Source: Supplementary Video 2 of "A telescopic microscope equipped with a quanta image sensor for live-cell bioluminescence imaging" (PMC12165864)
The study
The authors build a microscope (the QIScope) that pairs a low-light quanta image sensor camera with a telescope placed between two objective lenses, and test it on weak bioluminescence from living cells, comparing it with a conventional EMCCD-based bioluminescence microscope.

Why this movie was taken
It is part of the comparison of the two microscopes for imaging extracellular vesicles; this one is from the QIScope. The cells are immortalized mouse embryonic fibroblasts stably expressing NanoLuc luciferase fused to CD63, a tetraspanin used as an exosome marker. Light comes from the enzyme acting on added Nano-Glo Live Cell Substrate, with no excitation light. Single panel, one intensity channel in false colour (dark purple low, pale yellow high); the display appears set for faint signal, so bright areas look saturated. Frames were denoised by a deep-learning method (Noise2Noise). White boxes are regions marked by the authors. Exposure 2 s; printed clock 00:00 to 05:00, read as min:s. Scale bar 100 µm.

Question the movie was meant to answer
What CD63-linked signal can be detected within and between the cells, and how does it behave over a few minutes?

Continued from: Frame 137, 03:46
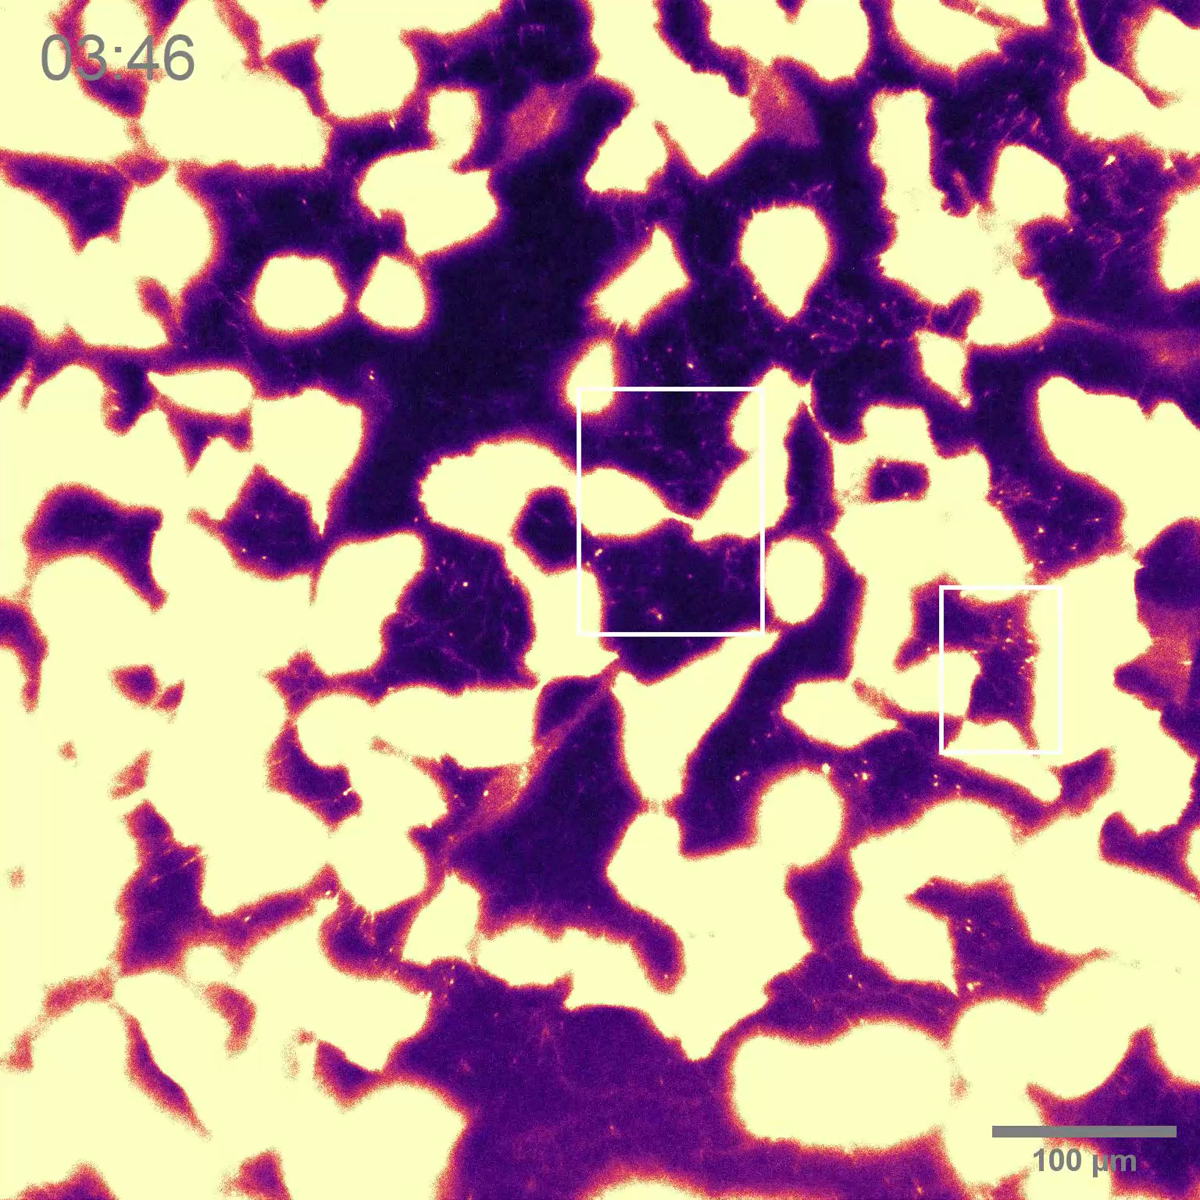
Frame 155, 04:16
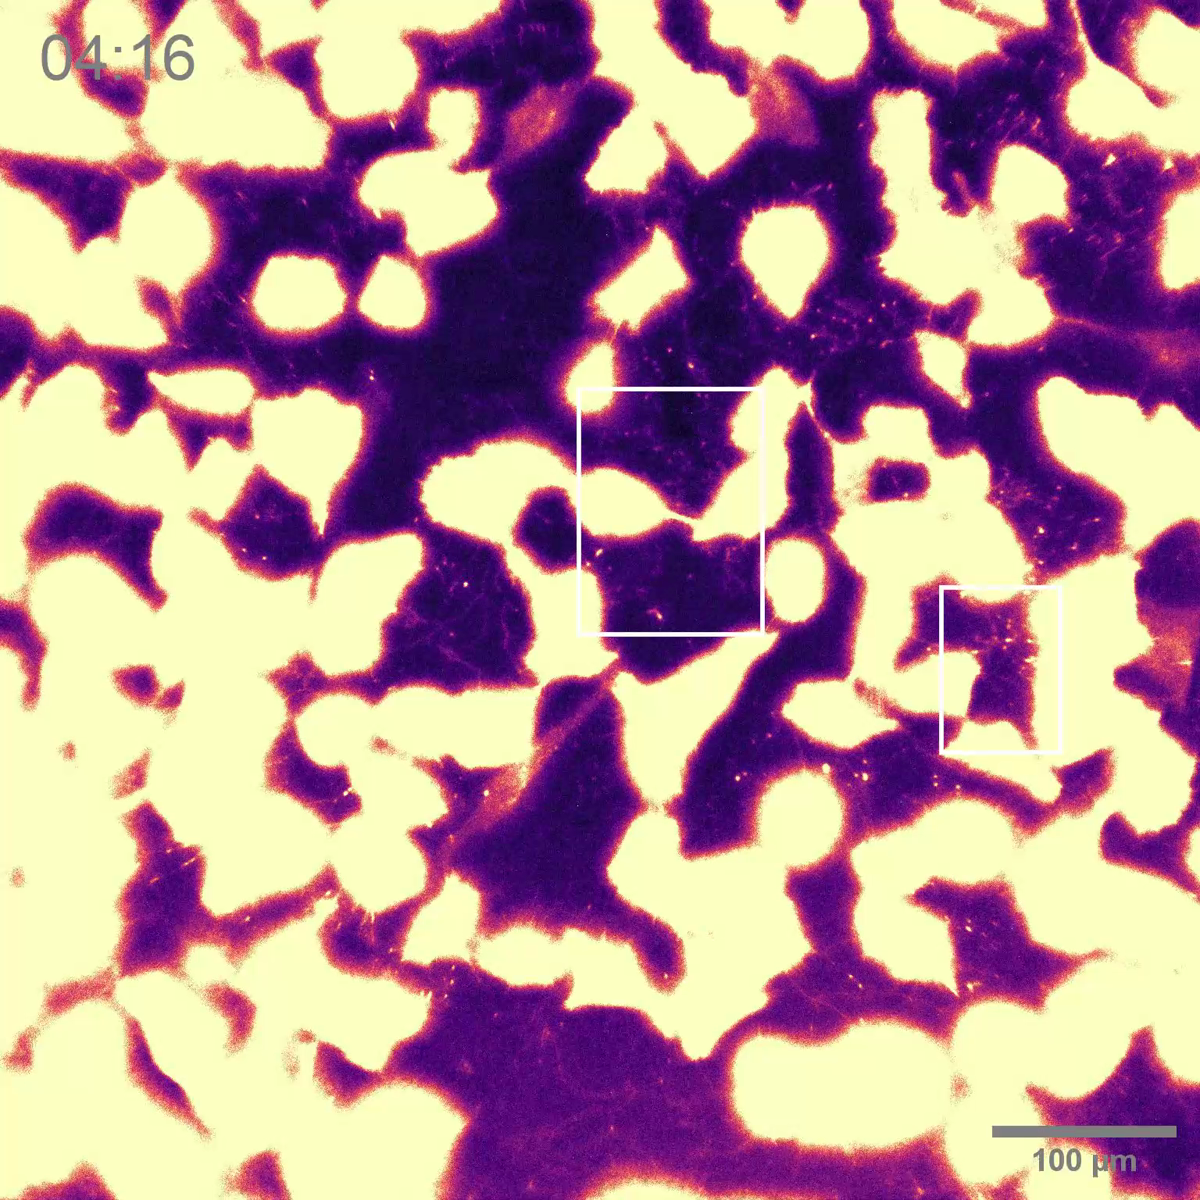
The fibroblasts and the CD63 between them show no clear change over these 30 s. The lone punctum in the thread-filled gap, the close group and left-edge punctum in the larger box, and the winding threads beside the teardrop-shaped cell keep their places. Fainter specks and short streaks in the box's upper half come and go in contrast without moving along a path, so no release, uptake or transport can be followed.

The compact cells also hold their outlines, including the neighbouring rounded pair beside the large upper gap. Among the crowded cells, the edge that pushed into a gap around two minutes has drawn back somewhat but still occupies about two thirds of the ground it took. One cycle of bleb growth and retraction typically takes about a minute [PMC4632591]. A bulge still there after two minutes therefore fits a sustained protrusion or shifted cell body better than a passing bleb. With no repeated blebbing seen, blebs are unlikely to be the main source of the CD63 outside cells, though saturation could hide small ones. Older deposition by crawling cells or earlier secretion remains more likely, but neither is witnessed here.

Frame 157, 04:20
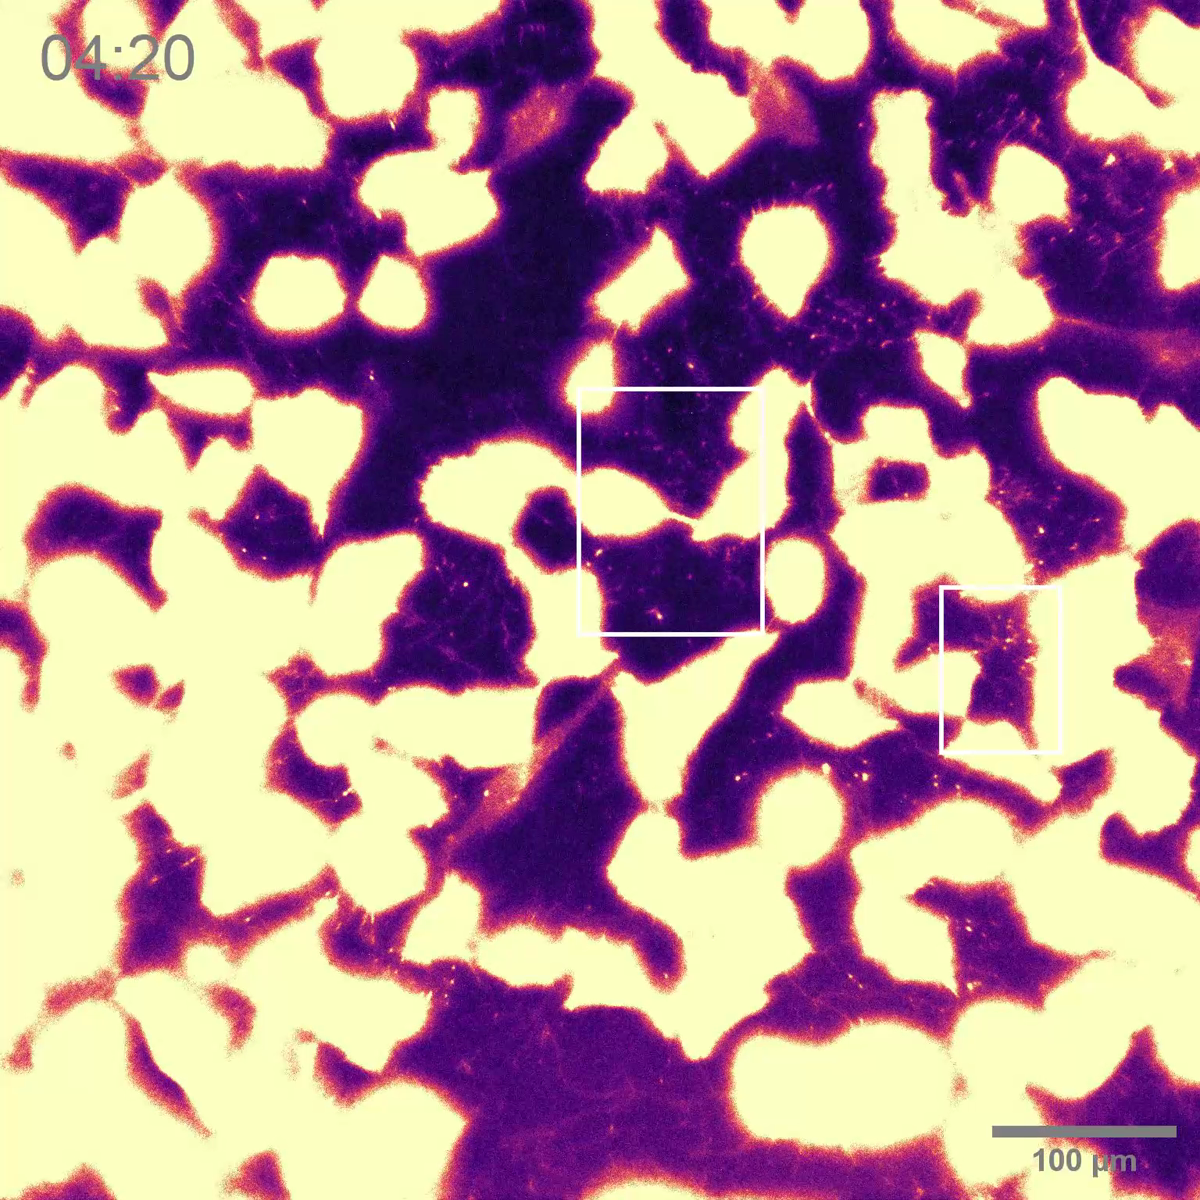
The fibroblasts and the CD63 between them show no clear change over these 4 s. The lone punctum in the thread-filled gap, the close group and left-edge punctum in the larger box, and the strand joining the two cells just above it all stay in place. The group's dimmer members vary slightly in brightness between exposures, which is within their usual flicker and does not show vesicles joining or leaving.

The teardrop-shaped cell carries short, fine spikes along its rounded upper margin, and these also persist. They are probably retraction fibres or filopodia with CD63 in their membrane, and similar structures could be the source of some threads lying free in the gaps. Four seconds cannot tell the two apart, because a filopodium growing at several micrometres per minute would lengthen by well under a micrometre.

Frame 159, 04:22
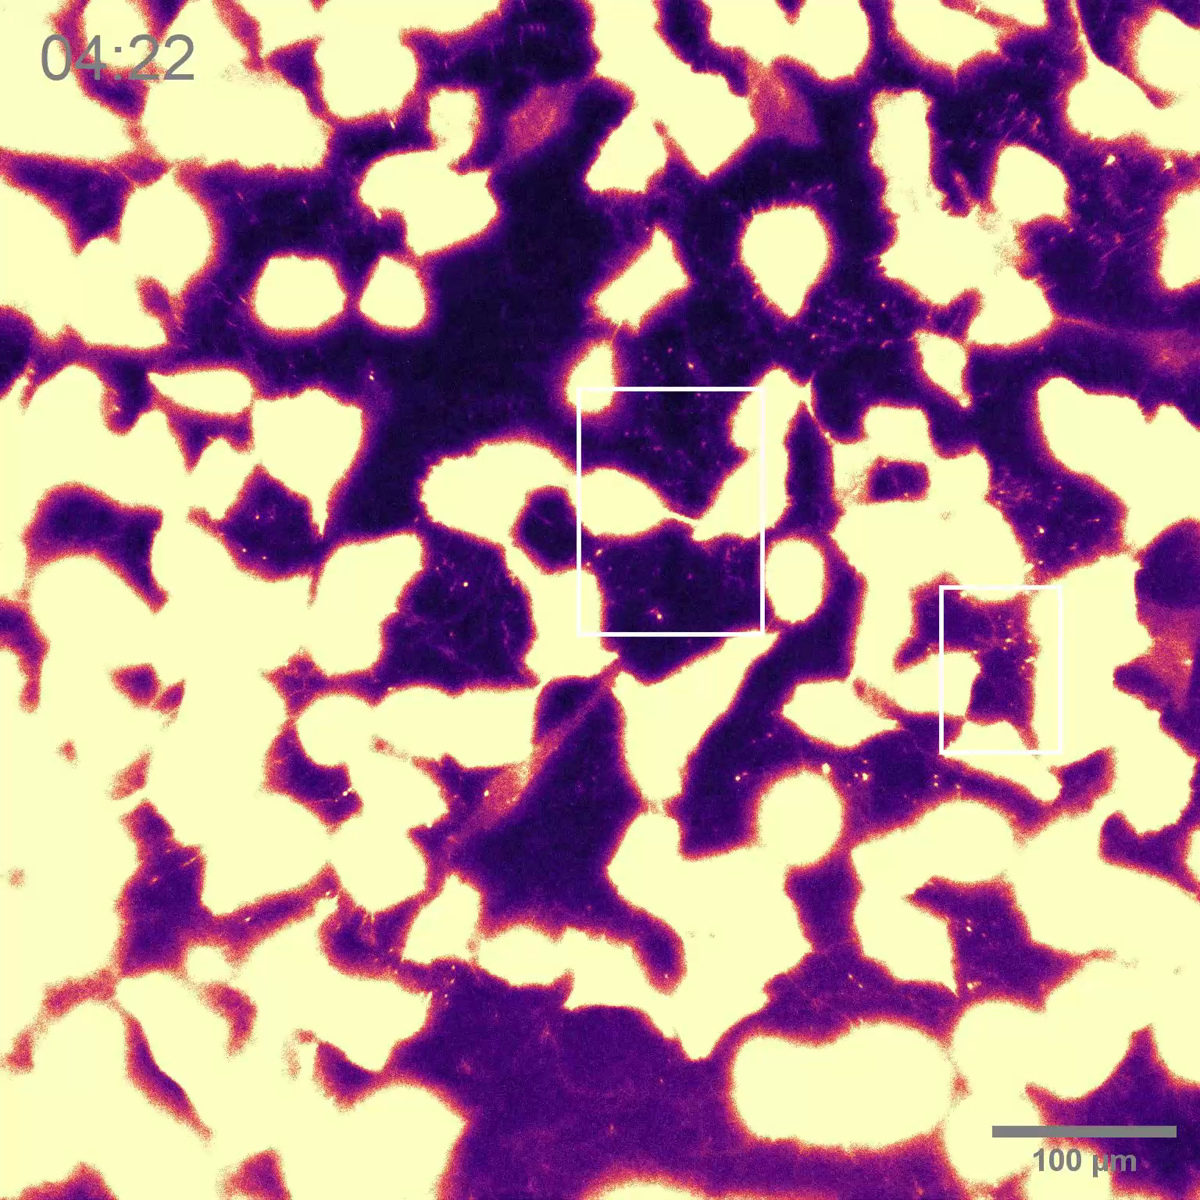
The fibroblasts and the CD63 between them show no clear local change over these 2 s, although the whole field dims by close to a tenth in this one exposure. Cell margins, gaps and weakly expressing cells all fall together, so a shift in intensity scaling is more likely than a loss of enzyme or substrate. Beside the teardrop-shaped cell, the crowded field of puncta and short threads keeps its pattern, with neighbouring puncta holding the same spacing. Vesicles diffusing independently would scramble that arrangement within one exposure, so most of the resolvable puncta there are probably held on the substrate or on membrane, not just the few bright ones followed so far. That crowding beside nearly empty ground fits local deposition, although its source was not seen.

The lone punctum in the thread-filled gap, the close group in the larger box and the bridge between the two cells also stay put. The small bead on the slender cell edge beyond that box's upper right side stands out a little more against its dimmer surroundings, at its earlier spot, so it does not show a new vesicle arriving.

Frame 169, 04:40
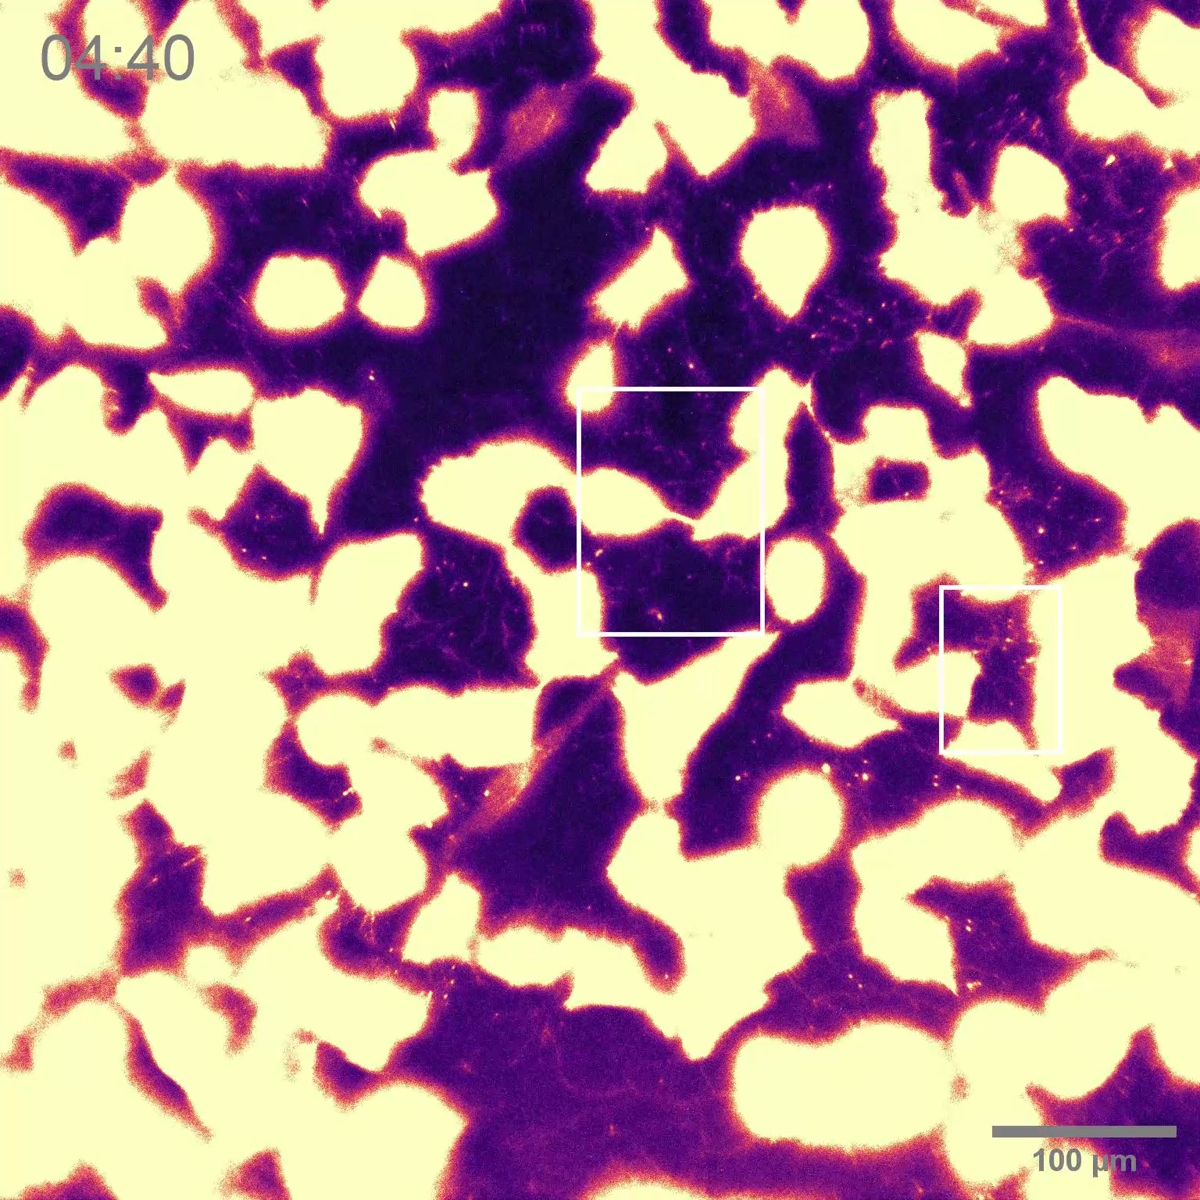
The fibroblasts and the CD63 between them show no clear change over these 18 s, when a free 100 nm vesicle would typically diffuse nearly 20 µm. The lone punctum and branching threads in the thread-filled gap, the close group in the larger box and the fine strand joining the two cells just above it hold their places. Some threads and short streaks look a little sharper, but along their old paths and within their usual flicker.

The small gap almost encircled by the hooked cell beside the larger box is a useful test of release, because CD63-rich membrane borders most of it. It stays dark, with no new lasting punctum, so the surrounding cell does not visibly load it with adherent vesicles. This does not rule out secretion: the gap is only about 30 µm across and probably open to the medium above, so free vesicles could leave within about a minute, too faint and blurred to resolve.

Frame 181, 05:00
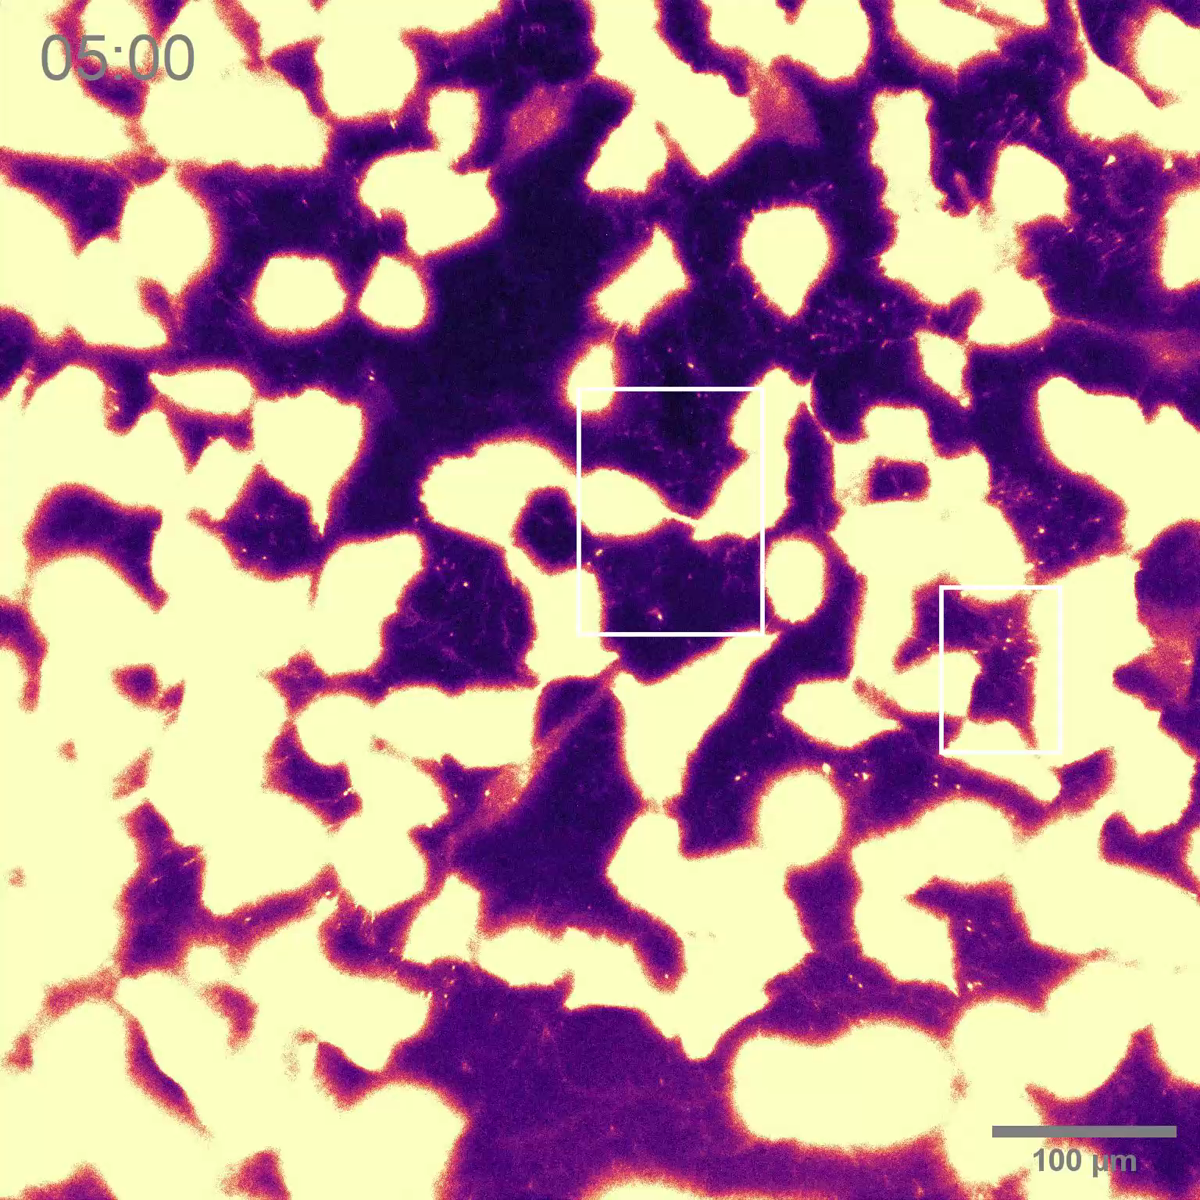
The fibroblasts and the CD63 between them show no clear change over these last 20 s. The lone punctum in the thread-filled gap, the close group in the larger box and the strand and bridge joining neighbouring cells hold their places. Threads and the puncta along the cell margin in the smaller box vary only within their flicker. Compared with the start, though, the broad lower gap and some weakly expressing cells glow about a tenth less, so NanoLuc output has probably eased as substrate was used or the enzyme lost activity, without coming near to stopping.

Over five minutes, then, most resolvable CD63 outside the cell bodies behaves as an anchored population, probably adherent vesicles, retraction fibres and deposited membrane, with a mobile minority seen in the first minute and a half. Its origin may simply be too slow to see: the teardrop-shaped cell moved only about 2 µm, or 0.4 µm per minute, a pace that would need about two hours to leave a 50 µm trail. Other migrating cells do leave CD63-positive exosome trails and retraction fibres behind them [PMC7190671]. Fast-diffusing exosomes, and fusion inside the saturated cells, remain untested rather than absent.

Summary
These fibroblasts carry NanoLuc on CD63, which cycles between the cell surface and late endosomes and can leave on vesicles or shed membrane. Light needs tagged enzyme, substrate and oxygen, but not ATP, so it does not prove that labelled material belongs to a living cell. From 00:00 to 05:00 most cell bodies stayed saturated, while puncta and fine threads marked CD63 between them. The brightest puncta kept their positions to within about 1 µm, so they are probably adherent vesicles or swellings on anchored membrane. A minority moved: in the upper half of the larger box, one punctum travelled about 30 µm in stops and starts and reached a cell margin by about 01:26. Between about 01:36 and 02:08 one cell edge among the crowded cells pushed some 15 µm into a gap. Light output eased by about a tenth in some regions over the movie. The opposite shifts of cells and gaps at 03:28–03:32, undone by 03:34, were probably a detection or processing fault. No release or uptake event could be established.

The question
The movie answers it partly. It shows CD63-linked puncta and threads outside the saturated cell bodies, in both boxes and several other gaps, from 00:00 onward, and two kinds of behaviour. Most of the resolvable material is anchored for five minutes. One punctum in the larger box is clearly mobile; the authors describe a diffusing particle there, presumably an extracellular vesicle. Over 2 to 4 s it spread more than tenfold more slowly than a free 100 nm vesicle would, yet it covered much ground overall, which fits repeated binding and release or a bias toward the cell. A fainter punctum in the smaller box wandered several micrometres before fading at about 01:10, with less confidence. The movie does not establish that these are exosomes, where they came from, whether the cell took one up, or how often CD63 is released. Events inside saturated cells and fast-diffusing vesicles are inaccessible.

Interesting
The mobile punctum paused for up to 10 s or so between moves and ended at the bridge joining two cells. The movement is clear; whether it was diffusion with sticking, transport on an invisible process, or capture by the cell is not. Faster exposures with a membrane label would separate these.

CD63 outside cells is patchy: crowded beside the teardrop-shaped cell, aligned in streaks beside the column-like cell, and scarce in the large upper gap. Other migrating cells leave CD63-positive exosome trails and retraction fibres [PMC7190671], so old tracks are a plausible origin, but it is a guess here. The teardrop-shaped cell itself crept about 2 µm in five minutes, too little to show a trail forming. Hours of imaging with a membrane dye, then electron microscopy of the same gaps, would test it.

One cell edge among the crowded cells advanced at about 0.5 µm/s, fast for a fibroblast lamellipodium, and had drawn back only partly by the end. A bulge or a shifting cell body could explain it. By contrast, the seam that opened left of the smaller box kept its outline and fits gradual dimming below saturation. An unsaturated display and a membrane marker would settle both.

A few elongated cells glow far less than their neighbours, despite stable reporter expression. They may carry less CD63–NanoLuc, or be thinner or receive less substrate. Immunostaining the same cells for NanoLuc and endogenous CD63 would test it.

